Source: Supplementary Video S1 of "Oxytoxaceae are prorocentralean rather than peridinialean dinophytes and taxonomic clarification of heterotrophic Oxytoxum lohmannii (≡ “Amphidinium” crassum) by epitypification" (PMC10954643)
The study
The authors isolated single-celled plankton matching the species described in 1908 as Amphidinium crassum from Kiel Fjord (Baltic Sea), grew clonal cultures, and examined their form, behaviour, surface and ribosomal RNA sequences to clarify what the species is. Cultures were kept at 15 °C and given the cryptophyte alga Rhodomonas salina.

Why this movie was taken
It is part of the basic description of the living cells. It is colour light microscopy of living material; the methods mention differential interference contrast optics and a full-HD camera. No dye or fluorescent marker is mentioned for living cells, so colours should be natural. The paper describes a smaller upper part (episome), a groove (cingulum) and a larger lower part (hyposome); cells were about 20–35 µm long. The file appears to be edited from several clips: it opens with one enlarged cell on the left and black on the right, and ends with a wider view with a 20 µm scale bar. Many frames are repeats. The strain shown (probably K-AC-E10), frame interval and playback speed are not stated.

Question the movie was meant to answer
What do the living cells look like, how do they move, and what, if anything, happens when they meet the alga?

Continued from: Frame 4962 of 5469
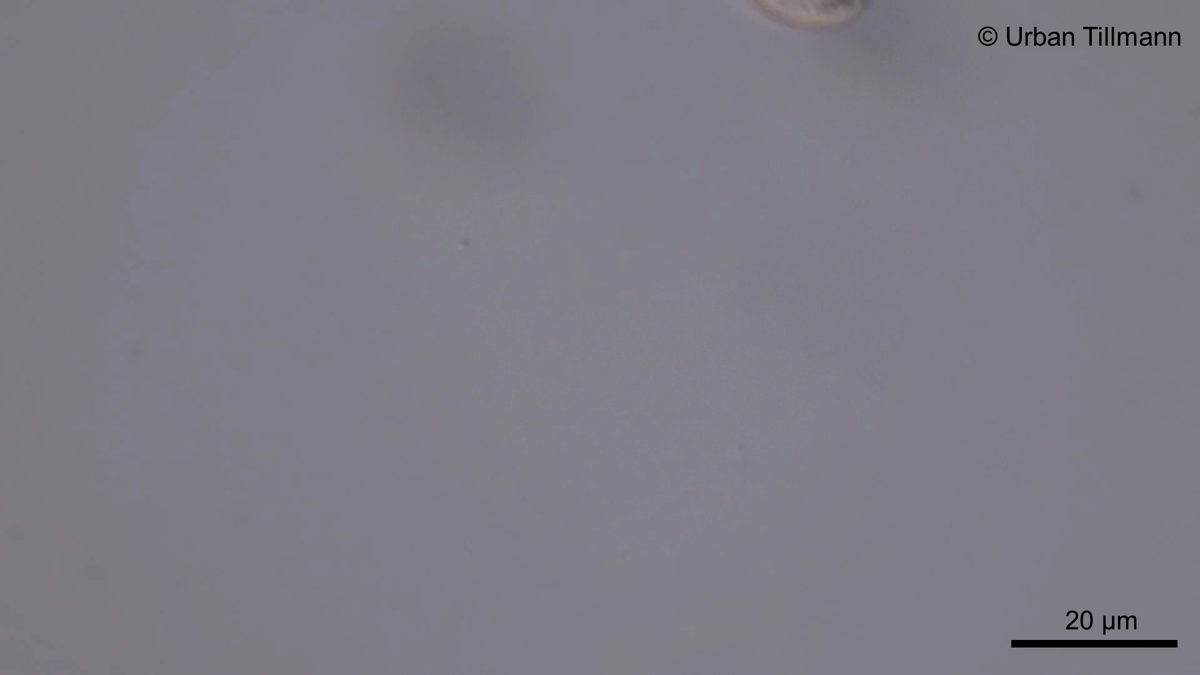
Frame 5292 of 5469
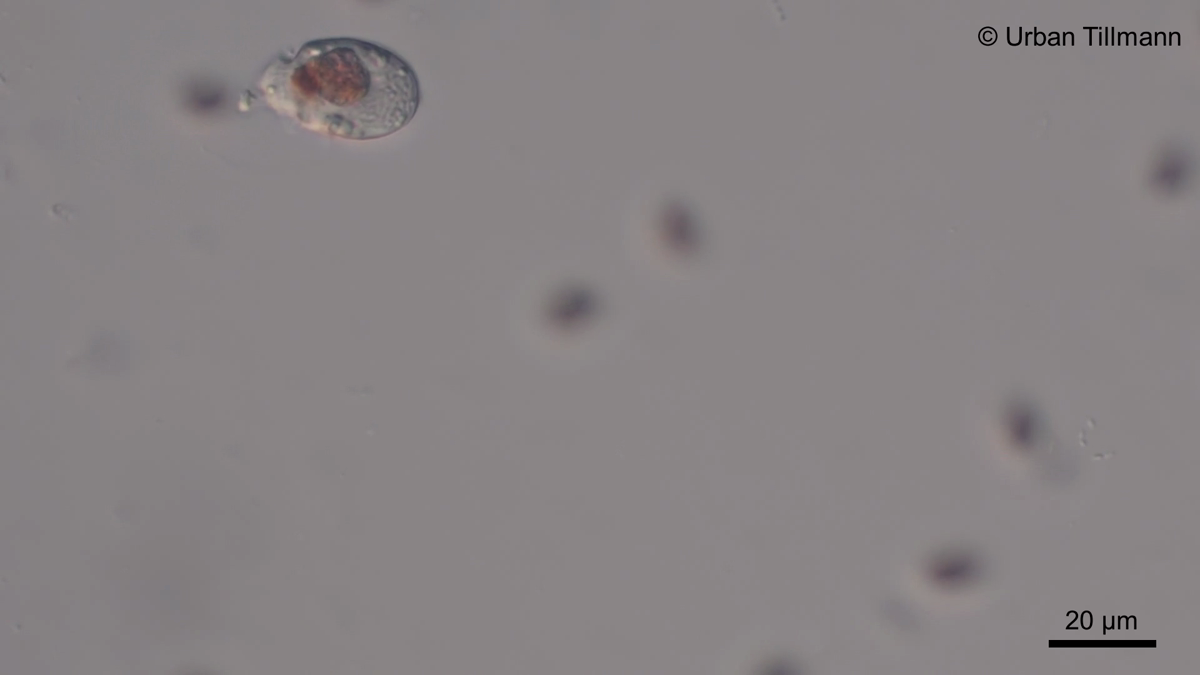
The dinoflagellate empties a captured *Rhodomonas* while swimming, so feeding does not anchor it to one place. At first the alga, about 10 µm long and still pigmented, is held at the front of the episome and swings from tip to side while the predator turns nearly on the spot. The pair then travels past stationary algae as the pigmented part outside shrinks. In these views a narrow reddish column leads from the prey alongside the episome to the hyposome, the third time prey pigment has been drawn in this way. Later only a colourless sphere, roughly 4–5 µm wide, sits at the episome, and it collapses to small refractile remains. Reddish material meanwhile appears in front of the old vacuole, and both bodies stay distinct at the end.

The sphere is probably the emptied husk, so this again fits myzocytosis through the peduncle, as known from other dinoflagellates (PMC6843895). The column shows the tube only when it is filled; its own wall is not resolved.

The blurred alga ahead is at another depth, so no new capture is shown.

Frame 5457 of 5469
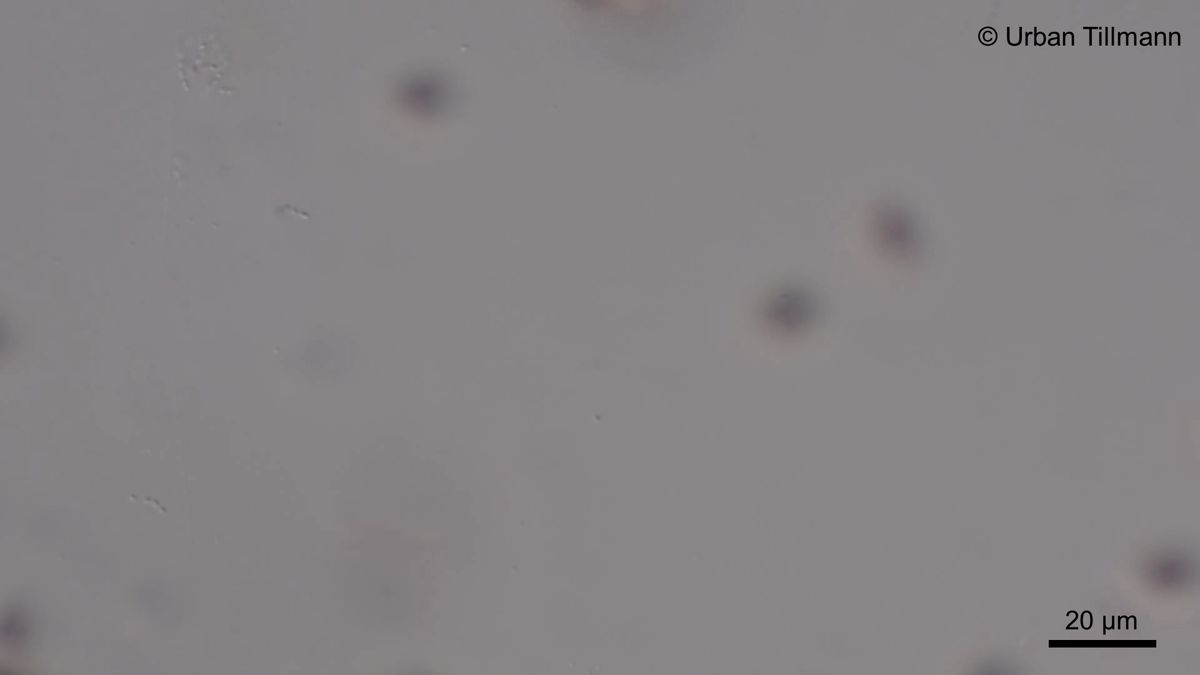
The dinoflagellate appears to have finished this meal and leaves with both food bodies still separate. It first stays roughly in place while turning its episome.

During the turn, a thin strand about 4–5 µm long projects from the episome. It first carries a small refractile clump, probably the emptied prey remnant, then is bare, then only about half as long, and finally gone. This sequence suggests that the peduncle drops the husk and is drawn back in, which supports the tube-feeding reading; tilting out of focus could exaggerate the shortening, and a strand of prey residue is a less likely alternative. No pigment is visible in it, as expected once transfer has stopped.

The cell then starts to swim. It moves about 23 µm past stationary algae with the episome leading, is next found about as far back, and then leaves the view on that side; the turns between are not sampled. A broad, blurred reddish patch at the edge of view is probably this cell at another depth.

Beaded rows in the rear hyposome again suit condensed chromosomes, though surface relief remains possible.

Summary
This dinoflagellate lives by sucking the contents out of algae and digesting them in large vacuoles, with no sign of chloroplasts of its own. Its small episome, cingulum and larger hyposome are clear in frame 1. Cells swim among mostly stationary *Rhodomonas* (frames 221–540). Focus series (about 815–1871) show the pigmented vacuole at the front of the hyposome, clear globules that are probably reserves, and worm-like strands behind, probably condensed chromosomes. One slim cell has no meal.

Under the heading "cell division", joined pairs swim with the whole meal in one partner (2146–2366). Separate cells labelled "early stage" and "late stage" (2366–3125) suggest lengthwise or oblique division, though none completes it on screen. A labelled peduncle appears at rest (3125–3532).

Feeding fills the last third. Three captures follow one pattern: the alga is held at the episome, its pigment runs in a narrow column along the episome into the hyposome, and a colourless remnant stays outside (by 4467, 4962 and 5292). In the second, a visible strand tethers the prey first. After the third, a thin strand loses its remnant and shortens before the cell swims off (by 5457).

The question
The movie answers much of it. Form is clear: a small episome, a deep cingulum, a larger hyposome and a coloured food vacuole (frames 1, 1233, 2366). Angular cingulum margins suggest a plated wall, and the title's name, *Oxytoxum lohmannii*, fits that better than *Amphidinium*, but the movie alone cannot settle identity. Movement is only partly answered: cells swim freely, as pairs and while feeding, but speed, path and rotation cannot be measured from this sampling. What happens with the alga is clear: it is caught, tethered or held, and emptied (3972–4467, 4500–4962, 5001–5292). Pigment in a narrow column, shrinking prey and empty remnants point to feeding through the peduncle rather than whole engulfment. The wall of the tube is not resolved during transfer, so that last step rests on inference.

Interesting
1. Division may leave one daughter unfed. All pigment lies in one partner of the pairs (2146–3125), so sisters may start with different reserves and hunger. I am fairly confident about the unequal meal; whether it matters for the sisters is a guess. Filming isolated pairs to separation, then comparing the sisters' growth and feeding, would test this.

2. A full vacuole does not stop feeding. Well-fed cells took further algae, and old and new bodies stayed distinct in two of the meals (3972–4467, 5001–5457). Some two-part vacuoles, such as the golden and pink one at 2366, may therefore be successive meals. I am confident about the feeding, moderately about that origin. Offering differently labelled prey in sequence would test it.

3. Capture uses a tether. A strand about 4–5 µm long joins episome and alga, and the prey follows when the predator backs away (4561–4601); a fainter one bridges the gap in the first capture (4001–4011). Whether this is the peduncle itself or a separate capture thread is open. High-speed, high-magnification imaging and electron microscopy of cells fixed during capture could tell them apart.

